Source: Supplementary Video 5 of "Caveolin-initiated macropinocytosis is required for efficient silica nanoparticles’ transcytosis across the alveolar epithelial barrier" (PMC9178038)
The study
The authors add fluorescent amorphous silica nanoparticles, which form agglomerates, to cultured human alveolar epithelial cells (the A549 line and primary cells) and use several kinds of microscopy to study how the cells interact with them.

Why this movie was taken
It looks at the underside of live primary human alveolar epithelial cells, grown as a confluent layer on glass, after particles were applied to the top. No inhibitor is mentioned. It is TIRF imaging with an illumination depth of about 100 nm, so only things very close to the coverslip are lit. Green is Alexa 488-wheat germ agglutinin labelling the plasma membrane; green areas are patches of basal membrane attached to the glass, and dark areas are where the membrane is off the glass. Red is the nanoparticles. Single panel. The printed clock, apparently min:sec after particle addition, runs from 10:00 to 18:20 over 101 frames (about 5 s apart). The scale bar's length is not given in the text available.

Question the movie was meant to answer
What red signal, if any, is seen near the glass over time, and where does it lie relative to the green patches?

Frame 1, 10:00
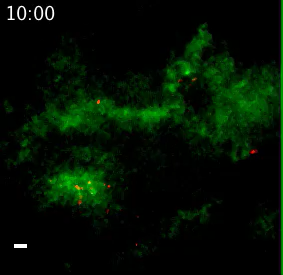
Alveolar epithelial cells form the thin barrier between inhaled air and the tissue beneath, with tight junctions sealing neighbouring cells and separating apical from basal membrane. In this confluent primary layer the basal membrane grips the glass only in places. Wheat germ agglutinin, which binds sialic acid and N-acetylglucosamine on surface glycoproteins, reports those close contacts here because the illumination reaches only about 100 nm. The unlit areas are therefore mostly membrane arched off the glass, not necessarily gaps between cells. The silica was applied apically, so the experiment asks whether agglomerates reach the basal side, and where.

By ten minutes some already have. Several small particle signals lie within one strongly attached patch, a few overlapping its membrane label, and others sit at its margin. Two or three more line the rim of an unattached pocket enclosed by adherent membrane; another borders a large contact area, and one sits on a long adherent band. A few lie where little or no membrane is lit, and these say most: if the membrane there really is lifted beyond the illumination, a lit particle must be in the cleft beneath the cell. Where particle and membrane label overlap, a vesicle just above the basal membrane and a particle trapped beneath it look alike. Particles could have crossed inside vesicles, slipped between cells, or entered through a defect. In mouse lung, silica agglomerates were seen inside type II cell endosomes and on both faces of type I cells [PMC6768543].

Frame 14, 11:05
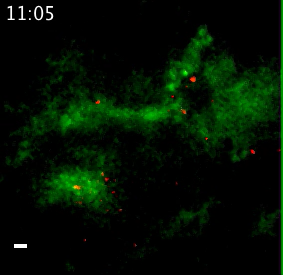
The basal side of these cells is now a site of rapid particle turnover, while the main contacts stay in place. Around the unattached pocket, silica signals appear, fade and reappear on the rim within about 10 seconds. By 10:50 a larger signal has gathered at its upper edge, beside a strongly adherent spot, and it is still there at 11:05. Because the surrounding contacts hold their position, cell movement is unlikely to explain this. More likely, particles move into and out of the 100 nm layer, either in vesicles that approach and leave the basal membrane or drifting in fluid in the cleft beneath it.

Two other particles, one on the long adherent band and one beside the large contact, stay put in every frame, as expected if docked or stuck to the glass; their steadiness also shows that the whole field is not going in and out of focus. In the strongly attached patch, silica increases severalfold to 10:50, then drops by 11:05 to mainly one signal, while several now line its margin. Rim enrichment could mean preferred delivery there, or simply that tight adhesion leaves particles little room.

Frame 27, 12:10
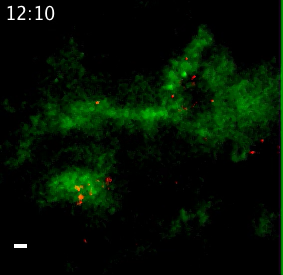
Silica keeps returning to the same few sites on the basal side, which suggests confined or tethered particles rather than free drift. The pocket's large upper signal, still growing at 11:10, is almost gone five seconds later. Smaller ones then scatter just inside that edge, and a large signal at the lower-left rim at 11:50 is nearly gone by 12:10. Yet spots on the left and right rims recur in almost the same positions, and silica flashes on the strongly adherent spot above the pocket at 11:40 and again at 11:55 to 12:00. Vesicles held near the basal membrane and shifting in depth would do this, as would repeated deliveries to one site or particles trapped at the cleft's edge; weak signals may also flicker around the detection limit.

In the strongly attached patch, signals are back by 11:15 and form a small cluster that persists through 12:10, overlapping the membrane label. Particles can therefore dwell within tight contacts as well as at rims. The main contacts hold their place, so gross spreading or detachment does not explain the turnover. The pocket itself is narrowing, though: its unlabelled area is about a quarter smaller than in the first minute, as membrane creeps in or settles toward the glass.

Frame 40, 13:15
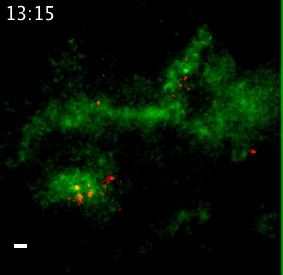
Silica is now accumulating at the margin of the strongly attached patch, just where the basal membrane lifts off the glass, and also within the patch. The margin signal grows from 12:10, stretches along the edge by 12:40 to 12:55, breaks into specks at 13:05 and is compact again, though smaller, by 13:15. Regrouping at the same place argues against a single release that disperses the particles. More likely, a loose agglomerate or several particle-filled vesicles are held at this edge and shift in depth; fresh arrivals could add to it. The cluster overlapping membrane label inside the patch more than doubles by 12:50. It weakens with the margin at 13:05, when the particle beside the large contact also dims, so a momentary focus change may add to that dip.

The pocket briefly gains a contact of its own: a small spot of membrane label, without silica, appears inside it by 12:20 to 12:30, stays through about 13:05 and is gone by 13:10. The lifted membrane probably touched down, or a labelled vesicle came close, so the pocket's roof can approach the glass. Silica gathers at the pocket's lower-left rim from 12:15 to 12:30, then fades as signals return to the upper-left rim. The particle on the long band remains docked or stuck.

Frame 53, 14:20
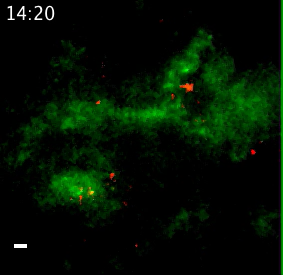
Silica now reaches the glass most strongly at the upper-left edge of the unattached pocket, about two thirds of a scale-bar length from where the earlier signal sat at 10:55. A group as large as most of that earlier signal has held this place from about 13:30 to 14:00; by 14:10 it has roughly tripled, and it is still present at 14:20. A loose agglomerate settling toward the glass, or several loaded vesicles converging, could do this within 10 seconds. The signal extends from the rim into the pocket. If the membrane there is truly lifted, this part probably lies beneath the cell, although slight overlap with membrane label leaves a vesicle or a local membrane dip possible.

Meanwhile, the margin of the strongly attached patch holds a large, shape-changing cluster until 14:00, which shrinks by 14:10. Silica within the patch strengthens at 14:15, then most of it vanishes within five seconds at 14:20. The pocket's signal and the fixed particle beside the large contact do not weaken with it, which argues against focus drift and favours a local, independent shift in depth. A brief group over sparsely attached membrane, present from about 13:25 to 13:50, is almost gone by 13:55.

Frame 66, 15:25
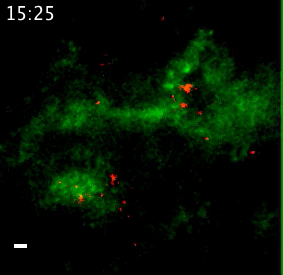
The upper edge of the unattached pocket now retains silica instead of cycling it. The large signal that formed by 14:10 is present in every frame through 15:25, whereas the one of 10:50 lasted about 20 seconds. It grows to about twice its 14:20 size by 14:45, then loses its extensions and is back near its starting size by 15:20. Its core stays put meanwhile, as expected of an agglomerate or group of loaded vesicles docked near the glass, with loosely held particles around it. The signal shows a little more membrane label than its surroundings, more than the cluster beside the strongly attached patch does. An isolated particle over nearly bare glass shows a similar excess, however, so this is no evidence that silica is wrapped in membrane.

Within the strongly attached patch, particles re-accumulate from 14:30 to 15:05, then thin to mainly one signal by 15:25. Silica on the pocket's lower-left rim fades by 14:50 to 15:00 and rebuilds by 15:25, and a new site appears at the pocket's bottom rim from about 15:10. These changes do not rise and fall together, so each site appears to gain and lose silica independently.

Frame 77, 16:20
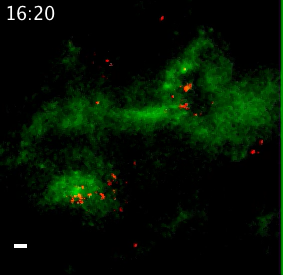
Within the strongly attached patch, silica is building up again under or just above tightly adherent membrane, spreading from one main signal and a few specks into a broken row along its lower half. At 16:00 part of this group overlaps the membrane label strongly, but by 16:20 most of it is particle-dominated. Loaded vesicles arriving near the basal membrane would fit, as would a trapped agglomerate loosening or shifting in depth.

At the margin, the compact cluster dwindles by 15:35, regroups by 15:50, then scatters. A separate particle appears beyond it by 16:00, where little membrane is attached, and holds its place through 16:10. By 16:20 a weaker signal lies about one scale-bar length away, either the same particle moved or a new one.

The pocket's upper signal has now persisted for over two minutes, though it falls to about half its 15:25 size by 15:55 before partly recovering, supporting docking there. As it shrinks, the lower-left rim gains silica, peaking at 16:10, and may receive some of it, though no transfer is visible. Beside the large contact, a second particle reappears by 16:20 at a spot it has occupied on and off before, another sign of a fixed site going in and out of reach of the illumination. The main adhesions keep their overall shape, so silica is moving without gross remodelling.

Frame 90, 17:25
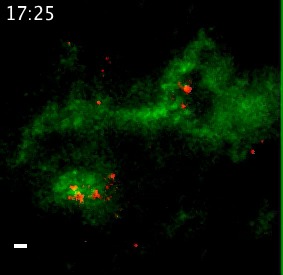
The basal side is now holding more silica at two established sites, favouring retention there over transient passage. The pocket's upper signal, which had shrunk by 16:20, enlarges again by 16:30 to 16:40 and stays large and compact through 17:20, extending its continuous presence to over three minutes. Added particles, fusing or clustering vesicles, or an agglomerate settling closer to the glass could all cause this. The lower-left rim also keeps its silica throughout, though less by 17:25, when the pocket's opposite rim has lost its specks. Silica also flashes on the strongly adherent spot above the pocket from 16:20 to 16:45, as it did near 11:40 and 12:00.

In the strongly attached patch, silica roughly doubles between 17:20 and 17:25, as large clumps replace the broken row. Five seconds is very short for fresh uptake and crossing, so particles already close by probably moved down into the lit layer. At the margin, the cluster stretches by 16:50, is joined by a streak at the patch edge around 17:05, and then breaks up.

A lone particle over nearly unlabelled glass keeps its position whenever it is visible, which is most of this interval, and is probably stuck there. Its steadiness, with that of the particles on the band and beside the large contact, shows that the regrouping elsewhere is local. The main contacts keep their place, but faint membrane label is rising across the pocket, so its roof may be nearing the glass.

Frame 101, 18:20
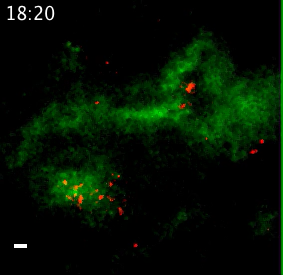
By the last frame, silica is held at several sites on the basal side of this layer, at tight contacts and at their edges, and covers roughly three times the area it did in the first minute. The particle beside the large contact has not brightened, so this is not a gain in camera sensitivity. The pocket's upper signal has now stayed for over four minutes, shifting only about a quarter of a scale-bar length into the pocket, which fits a docked agglomerate or vesicle group. In the strongly attached patch, silica reaches its greatest extent of the movie at 18:00 to 18:05, then thins into separate spots by 18:20, several overlapping membrane label. The margin cluster persists until about 18:10, then shrinks, while farther along the edge a particle returns to a site it has visited repeatedly and is large at 18:20. Beside the large contact, one particle stays while its neighbour vanishes near 17:45 and returns.

The lone particle over nearly unlabelled glass keeps its position but dims at 17:45, so brief fading elsewhere need not mean departure.

The main contacts hold, but smaller membrane changes have built up: the pocket's unlabelled area is about a third or more smaller than at the start and one outlying contact has lost about half its label. Silica therefore reaches the glass without gross detachment, but settling membrane could bring some into view, and the movie cannot distinguish vesicular transport from passage between cells.

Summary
Alveolar epithelial cells form the thin barrier between air and tissue. This confluent primary layer grips the glass through scattered basal contacts, reported by wheat germ agglutinin, with the membrane arched away between them. Silica applied apically is already within about 100 nm of the glass at 10:00, as small signals in and around the strongly attached patch and at the rim of an unattached pocket. From there silica area rises unevenly to about three times its first-minute value, while a steady reference particle does not brighten. Until about 14:00 signals appear, fade and return within seconds, often at the same sites. Retention then becomes obvious in the pocket: a large signal forms at its upper-left edge by 14:10 and stays through 18:20. Silica in the strongly attached patch grows most after 17:20. The main contacts stay in place, but the pocket's unlabelled area shrinks by about a third or more. Loaded vesicles moving to and from the basal membrane would fit. So would particles shifting in the cleft beneath the cells, or membrane settling and lowering silica into the light.

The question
Particle signal is seen near the glass from the first frame and increases throughout. It lies in three settings: overlapping attached membrane, mainly in the strongly attached patch (12:10, 16:20, 18:20); at contact edges, including the pocket rim (14:20 to 18:20); and over unlit glass, which covers about 70% of the field but holds only roughly a fifth to a third of the silica. Silica is thus enriched in or beside adherent patches but not confined to them. The authors read silica in unlit areas as lying beneath the basal membrane, which the geometry supports if that membrane is truly lifted. The movie answers presence and position clearly, but the wider question only partly: initial arrival precedes 10:00, the route is not seen, and where labels overlap, intracellular and extracellular particles look alike. Transport through cells is plausible, since agglomerates were found in mouse type II cell endosomes [PMC6768543]. Without a particle-free control, some autofluorescence remains possible.

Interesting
First, silica returns to the same sites for minutes, and sites fluctuate independently. These may be preferred vesicle docking sites, or places where the narrowing cleft traps particles. I am sure of the recurrence, unsure of the cause. Two-angle TIRF with a vesicle marker, and an extracellular quencher that can enter the cleft, could separate these.

Second, the pocket changes from cycling silica to holding it while it narrows and its floor gains weak membrane label. A membrane spot also appears inside it from about 12:25 to 13:05. Membrane closing down could trap silica, or simply lower loaded vesicles into view. My confidence in the narrowing is fairly high, in the link low; tracking membrane height by two-angle TIRF would test it.

Third, one small outlying contact loses about half its label by 18:20, and a bright adherent spot above the pocket fades late, while the long band and large contact brighten. Uniform bleaching cannot explain opposite changes, so weak adhesions may be releasing while others tighten. My confidence is moderate; particle-free cells imaged identically, with a paxillin reporter, would show whether silica matters.

